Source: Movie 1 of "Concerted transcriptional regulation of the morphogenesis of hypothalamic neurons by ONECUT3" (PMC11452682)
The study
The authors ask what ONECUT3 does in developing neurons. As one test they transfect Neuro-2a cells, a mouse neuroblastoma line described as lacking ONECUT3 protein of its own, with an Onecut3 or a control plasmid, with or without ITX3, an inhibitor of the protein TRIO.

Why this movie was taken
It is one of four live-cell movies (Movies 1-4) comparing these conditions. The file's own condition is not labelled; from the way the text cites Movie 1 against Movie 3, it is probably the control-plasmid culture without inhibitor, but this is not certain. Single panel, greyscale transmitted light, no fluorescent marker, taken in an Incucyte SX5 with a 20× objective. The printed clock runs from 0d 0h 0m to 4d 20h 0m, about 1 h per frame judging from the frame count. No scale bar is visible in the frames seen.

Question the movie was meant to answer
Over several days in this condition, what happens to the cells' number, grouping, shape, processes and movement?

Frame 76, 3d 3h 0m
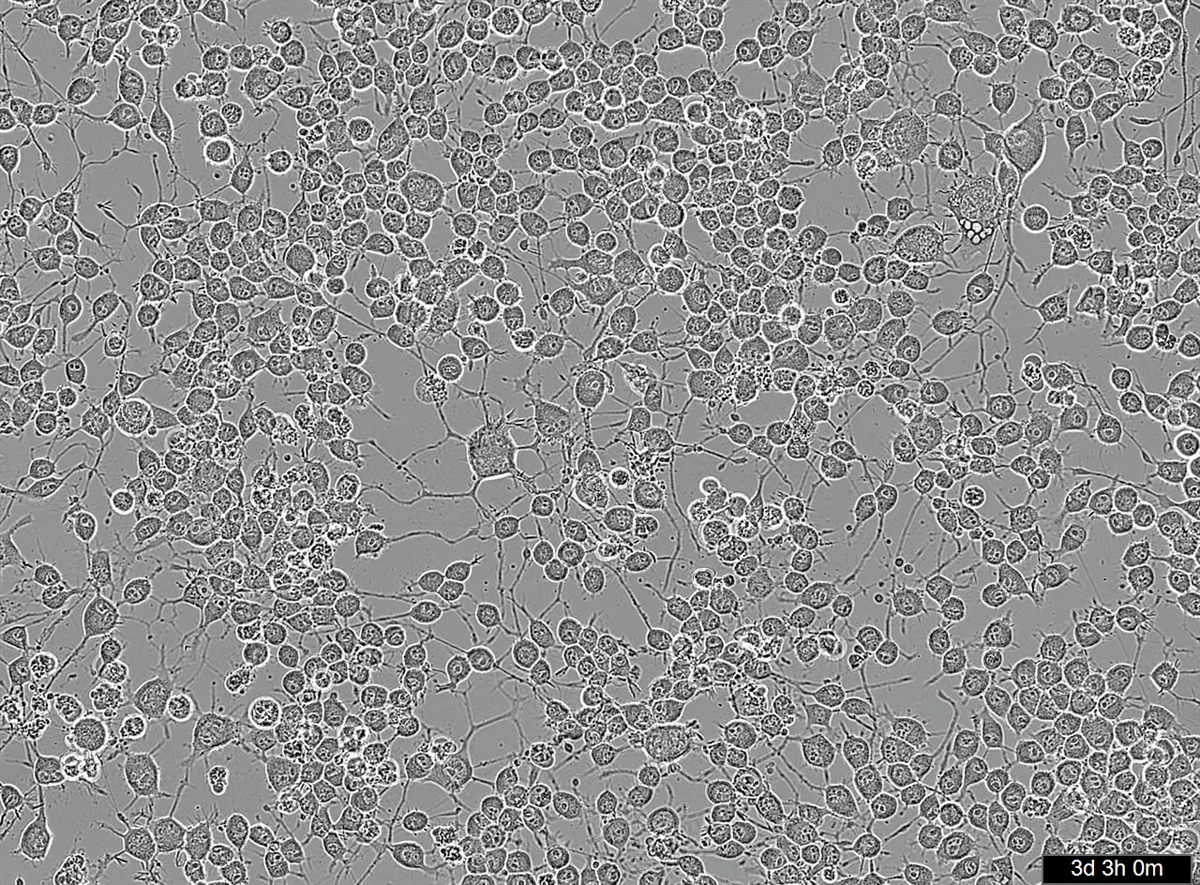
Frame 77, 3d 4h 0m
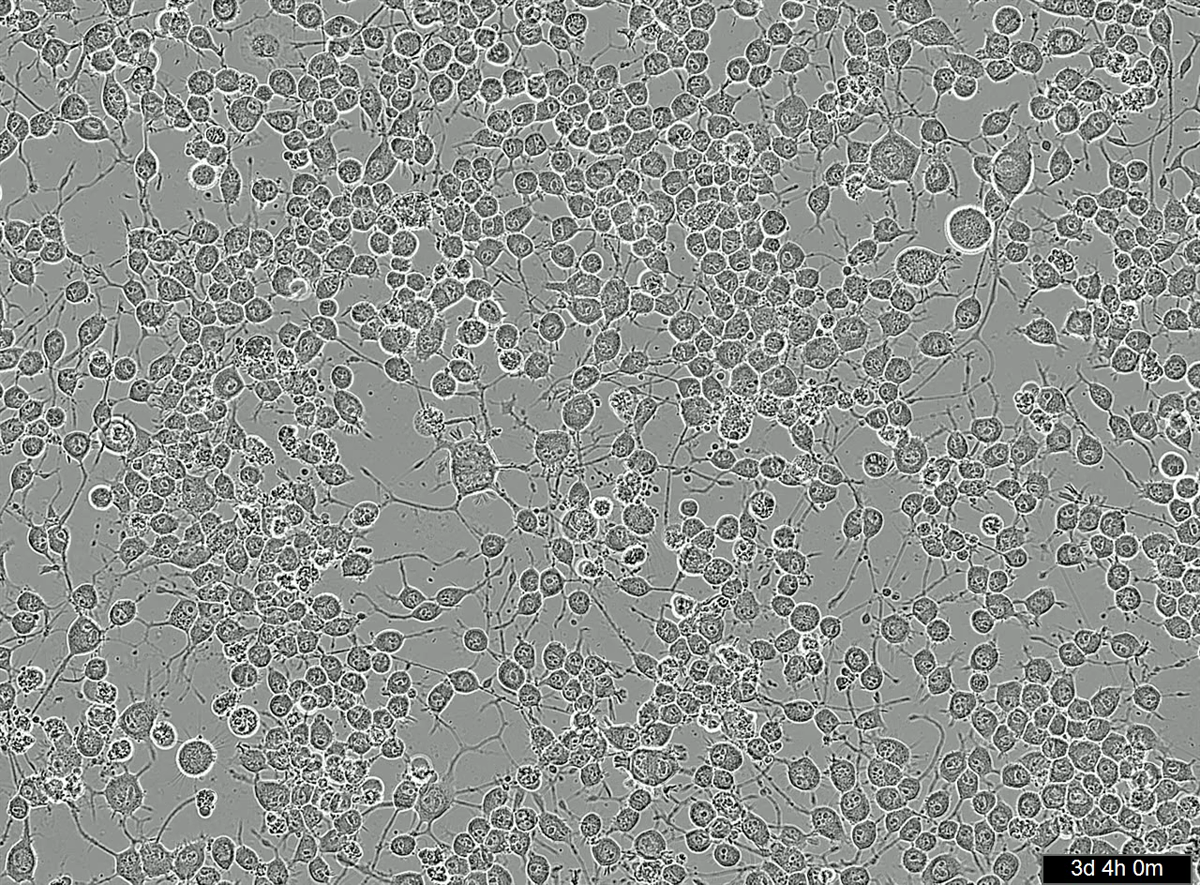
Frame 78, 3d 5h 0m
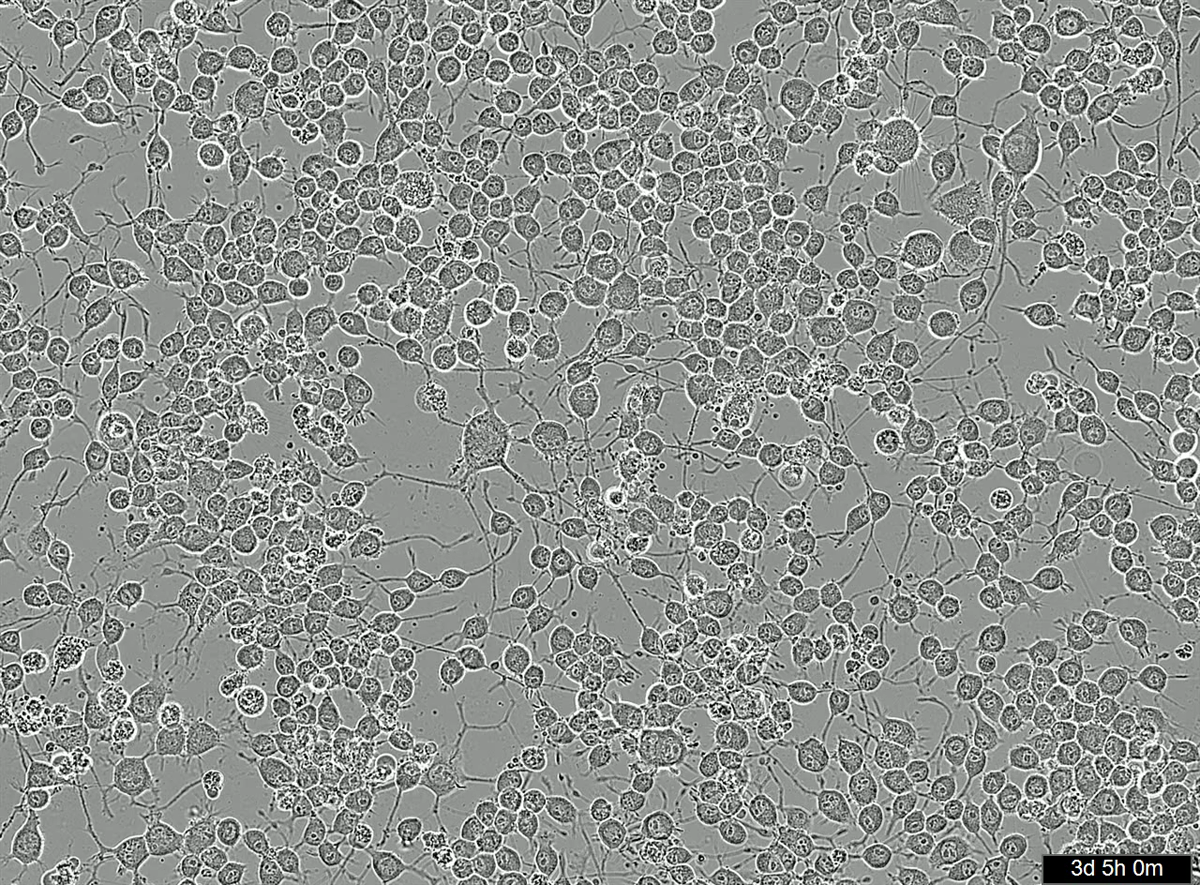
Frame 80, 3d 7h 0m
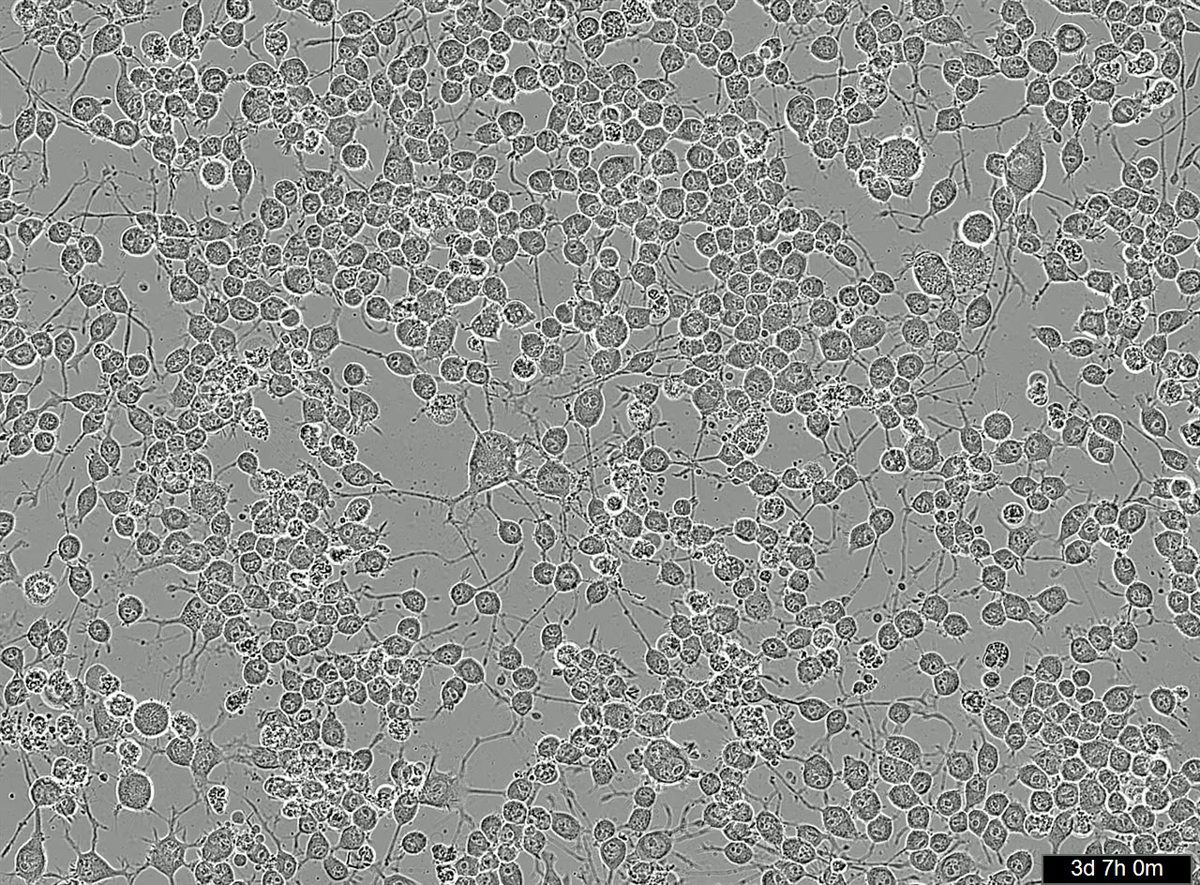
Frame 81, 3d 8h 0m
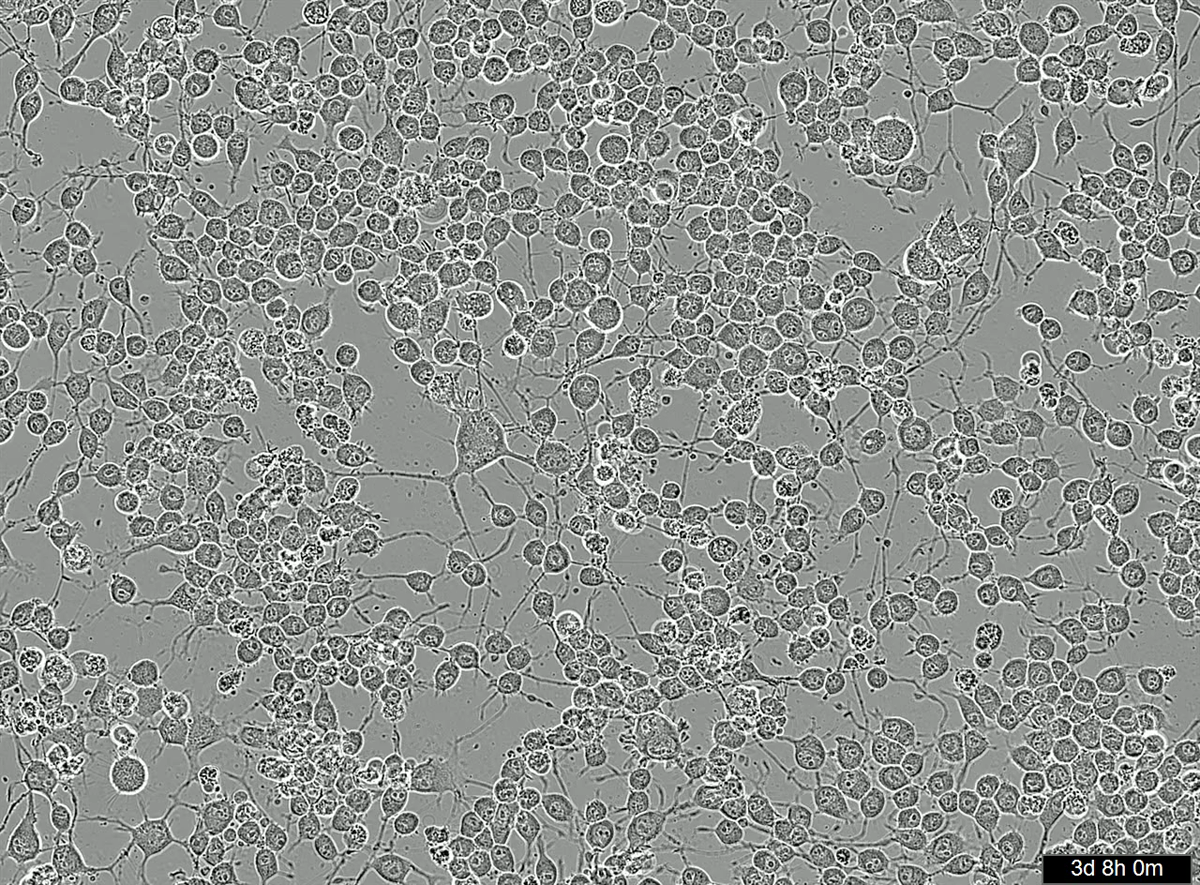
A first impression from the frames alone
Rounding time of oversized cells may predict whether they split or re-form as one giant. Seen: lower-left large spheres last about one to two hours and are each replaced by a touching pair (3d 5h, 8h, 9h). The central giant rounds at 2d 19h and respreads as one body by 2d 22h; another stays round from 3d 5h to 10h and flattens singly by 11h. Known: a delayed mitosis can end without cytokinesis and give a polyploid cell. Inference: the giants may be a self-maintaining subpopulation, with prolonged rounding marking failed division. The central giant's rounding is not much longer than the dividing cases, so the rule is weak there.

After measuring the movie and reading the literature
Long-rounded giant cells tended not to split
In one mouse neuroblastoma culture, ten large cells that rounded up for one or two hourly frames split in two, while three of the four that flattened back into a single giant had stayed round for three to six frames, which looks like ordinary failed cell division.

What cannot be shown comes first. There is no DNA or membrane marker and only one frame an hour, so chromosome condensation, slippage and furrow failure are inferences.

The pixels are as the first reader described. Most large Neuro-2a cells let go of the plate, become a bright smooth sphere for a frame or two and come back as two. A few of the biggest do not. The central giant was a sphere at frames 68-70 and one body at 71; the right-hand giant was round from 78 to 83 and flattened alone at 84. The lower-left cells were round for one or two frames and replaced by pairs. No repeated frames fall there.

I searched the whole movie for large roundings and scored outcome on shuffled strips hiding duration. At radius 18 px or more, 3 of 4 single re-formers but 0 of 10 splitters were round for three or more frames (permutation p=0.003; p=0.008 within two size classes). Against this, the true giants are three singles and four splitters, overlapping at two frames (p=0.057). If two unclear cells are counted as short and single, only 3 of 6 singles are long. An automatic duration measure weakens as its threshold rises, and size tracks outcome too. One smaller cell stayed bright for about four frames and apparently still split.

The likeliest biology is delayed mitosis ending without division. By eye, the central giant has two nuclei for many hours before rounding and many small ring-like bodies afterwards, but a spot count did not confirm the latter. In Movie 3 three giants also re-formed singly, one after pinching, but no comparable giant split there, so the contrast was not tested. Movies 2 and 4 were not testable. A re-rounding soon after birth warns that not all rounding is mitosis.

That giants maintain themselves is untested: the central giant already looked binucleate, its origin was not seen, and no second failure was found.

Searched passages of the source paper do not mention giants or failed division; only captions of Figures 5 and 6 could be read. The nearest opened paper reports undrugged tumour lines slipping after prolonged mitosis and becoming polyploid; another reports multinucleation by failed cytokinesis in live video. What is left as new is the cell line.

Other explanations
1. Size or ploidy drives both longer rounding and failure: about 40% as the reason for the association, and compatible with the main explanation. For: singles are almost all radius >=20. Against: the association remains when permuted within two coarse size classes (p=0.008), but these do not equalise size or ploidy, and radius >=20 alone gives p=0.057.
2. Non-mitotic rounding (stress, transient detachment): about 15% overall, higher for the six-frame giant, which had debris attached. For: a newly formed body re-rounded within 2 h. Against: interiors turn smooth, nuclear outlines vanish, and similar spheres divide.
3. Split and re-fusion between hourly frames: about 10% for most; in the Movie 3 pinching case furrow regression is the direct reading.
4. Scoring artefact (neighbours taken as daughters, jitter, halo threshold): under 10% for the named isolated cells; larger for radius-16 cells in crowded areas.

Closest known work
PMC8257792 (opened) is nearest: untreated oesophageal adenocarcinoma lines in which 11% (FLO, n=18) and 28.6% (JH-Eso-Ad1, n=7) of mitoses slip after up to 3 h or more and re-form a nucleus. Same: long mitosis ending undivided, without drug. Differs: DNA dye, 5 min frames, no focus on already giant cells.
PMC2669054 (opened): live-cell video of myxofibrosarcoma lines, 15 min frames, 72 h; multinucleate cells form by acytokinetic division. Same kind of event; no rounding-time rule in passages read.
PMC6721694 (opened): heat-stressed cancer cells become polyploid by slippage, cytokinesis failure or fusion.
PMC3208627 (opened): most binucleate tetraploid cells enter mitosis; multipolar when p53 is defective.
Search abstracts only: PMC9957731, PMC11090133 (hepatocyte endomitosis with normal mitotic timing, so prolongation is not obligatory), PMC3006339.
Left as new: only the cell line, Neuro-2a, for which two searches found no such report.

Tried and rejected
Automatic count of micronucleus-like spots in the central giant: first version found none (threshold too strict); at four thresholds it found no rise after respreading. It did not pick out what the eye sees, so I treat it as a failed test, and the micronuclei remain by-eye only.
Long radius-16 chains (f58-65, f40-44, f42-50, f68-75) dropped as not convincingly mitotic, several with nuclei visible.
A supposed single at f49 (330,423) rescored as unclear.
A Movie 3 vacuolated giant round for five frames left unresolved.
Two unclear main-movie cases put back as worst case.
Self-maintenance by tracing the central giant: origin not seen.

